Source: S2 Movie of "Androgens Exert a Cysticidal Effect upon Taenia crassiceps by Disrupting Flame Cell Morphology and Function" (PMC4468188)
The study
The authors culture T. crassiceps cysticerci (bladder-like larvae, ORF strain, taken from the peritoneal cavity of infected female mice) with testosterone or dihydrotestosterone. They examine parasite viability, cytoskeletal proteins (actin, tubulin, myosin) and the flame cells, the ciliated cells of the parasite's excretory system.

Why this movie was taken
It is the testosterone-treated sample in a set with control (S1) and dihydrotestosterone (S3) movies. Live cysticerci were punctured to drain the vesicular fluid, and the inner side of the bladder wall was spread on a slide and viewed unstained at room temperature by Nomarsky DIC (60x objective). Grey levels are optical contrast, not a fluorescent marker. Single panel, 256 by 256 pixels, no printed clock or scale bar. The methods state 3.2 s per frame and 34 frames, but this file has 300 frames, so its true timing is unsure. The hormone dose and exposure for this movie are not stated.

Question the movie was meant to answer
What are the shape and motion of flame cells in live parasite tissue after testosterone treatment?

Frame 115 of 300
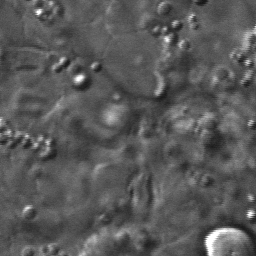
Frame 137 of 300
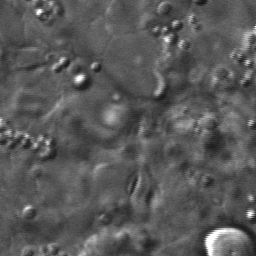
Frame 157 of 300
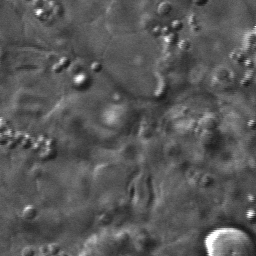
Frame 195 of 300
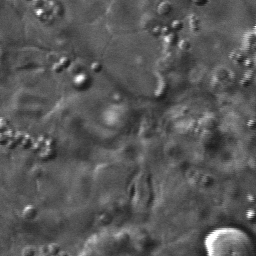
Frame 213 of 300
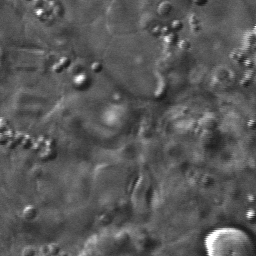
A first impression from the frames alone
One flame cell slowly changes tempo while its neighbour holds its rate and neither swing shrinks. Seen: the first tuft keeps the same set of postures and swing width, but its closest posture return moves through the movie (about 7, 19, 12, 17, then 5 frames). Per the earlier measurements, its apparent advance slides from about 0.436 to 0.40 of a beat per frame beyond whole beats, while the second cell stays near 0.477. Established: beat rate depends on ATP, dynein regulation, calcium or cyclic nucleotides, temperature and viscous load, and a failing axoneme usually loses amplitude or regularity too. Inference: the first cell retunes frequency without changing waveform, through a cell-local cause rather than whole-slide warming or tissue death. Undersampling hides whether the rate rose or fell.

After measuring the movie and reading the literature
One tapeworm flame cell slows, its neighbour doesn't
In living, testosterone-treated tapeworm tissue, one of three beating excretory cells kept a steady rhythm for about 100 frames and then changed tempo, most likely slowing by between 2% and 8%, without a measurable change in its swing, while its clearest neighbour stayed almost constant.

Flame cells drive fluid into a tapeworm's excretory ducts with a tuft of beating cilia. Three are visible in the testosterone movie, and one of the three changes tempo strongly. Cell 1 keeps time at 0.436 cycles per frame for about 100 frames, then slides almost linearly to 0.402, falling 3.6 cycles behind its early rhythm. Cell 2 moves by only +0.002. Cell 3, faint and missed by the first reader, shifts from 0.451 to 0.463.

What could not be settled comes first. Frames may hide a whole beat. Line scanning gave a possible test, because the two edges of cell 2 are recorded 18 rows apart. Taken simply, their delay gives 0.49 beats per frame. Correcting for the tuft's slight tilt gives 0.96, range 0.65-1.28. So the change in cell 1 is about 8% with no hidden beat, or about 2.4% with one. The delay's sign survives the correction and favours slowing. With that sign, waves in cells 1 and 2 and in the DHT movie run to the tapering tip, as cilia usually do. Cell 3's direction is unknown. No test of cause was possible.

The slide is not a clock fault. A brightness ripple laid down by the scanner stays within 0.2039-0.2066 per frame, and cell 2, timed by the same clock, is nearly flat. Tissue shifts are small, similar around both cells and mostly late. A single shared temperature change is unlikely because cell 2 barely responds. Still, slow trends in the three cells correlate (-0.65, -0.81, +0.59), although short-term changes do not, so full independence is not shown.

Swing is steady: 1.56-1.63 px on one edge and 1.69-1.74 px on the other. Small exceptions come late: two strands strengthen by 6% and a weak third harmonic rises. A failing tuft is therefore unlikely. Local calcium, ATP, second messengers or duct load remain untested candidates.

Nothing ties this to testosterone. The single cells followed in the DHT and control movies also wander in apparent rate, and dose is unstated. The paper gives no beat rates; it claims increased beating without measurement, and none of its six figures shows it. Its stated 3.2 s frames do not fit this file.

Slow frequency wander is known in Chlamydomonas, where beat period and swing are correlated. The new part is one flame cell changing tempo at nearly constant swing beside a steady neighbour: one event in one movie. Fast imaging of many flame cells, control tissue first, with temperature logged and a calcium reporter, would decide.

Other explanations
1. Frame-interval drift: about 1%. Ripple steady and cell 2 flat.
2. Whole-slide warming or nutrient change: about 7%. Cell 2 hardly moves while cell 1 slides. The earlier argument that cells 1 and 3 move in opposite directions is withdrawn as proof, because cell 3's direction is unresolved. Block rates do co-vary across the movie (cell 1 with 2: -0.65; 1 with 3: -0.81; 2 with 3: +0.59), but block-to-block changes do not (+0.05, -0.20, +0.22). The trend correlations count against full independence, so a shared trend with very different or opposite responses is not excluded.
3. Tissue death or axoneme failure: under 5%. Swing and regularity hold.
4. Motion or focus shift: under 3%. Local shifts are under 0.7 px, mostly after frame 250, and cannot remove 3.6 cycles.
5. Delayed effect of the jolt at frames 22-25: about 5%. The rate is flat for some 75 frames afterwards.
6. True rate rise with reversed aliasing: about 20%. Needs tip-to-base waves and conflicts with the row-delay sign.
7. Laser effect on a sensitive cell: about 10%, no test.
8. Testosterone: cannot tell. One movie per condition; control also wanders.

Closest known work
Nearest opened: PMC7616081 (passages). Single Chlamydomonas cells show slow oscillations in flagellar beat frequency, memory of hundreds of beats and frequency drift under filtered light; calcium is suggested. Same: slow frequency change within one cell during periodic beating. Different: alga; beat period and envelope area are strongly correlated there, whereas swing here is steady within a few percent. Left as new: a measured tempo change in one flame cell beside a steady neighbour.
PMC3055865 (opened, passages): T. solium flame cells filmed the same way, 'beating continuously', calcium suggested; no beat rate in the passages found.
Not opened, abstracts only: PMC5531833, frequency changes coordinated across ciliated cells in Platynereis; PMC3973360, variability in two coupled flagella; PMC9178357, frame-rate needs.
Older flame cell physiology lies outside the searchable set.

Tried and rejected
Claim of no hidden whole beats, hence exactly 8% slowing: withdrawn after the tilt check. Claim that cells move in opposite directions: withdrawn, cell 3's sign is unresolved. Scanner time-base fault, sample shift and repeated or spliced frames tested and not found. Background patches show the 0.2056 ripple plus slow drift, with a weak leak near cell 1. A first analysis of the third tuft used a wrong array index and gave spurious 1/6, 1/3, 1/2 peaks; replaced by a check. Its last-block phase fit (0.4685, residual 0.095) is a probable cycle slip; the windowed spectrum was used. The gradient-weighted row delay was unstable right of x=36 and was replaced by the four-flank average. Mains ripple in S1 inconclusive.

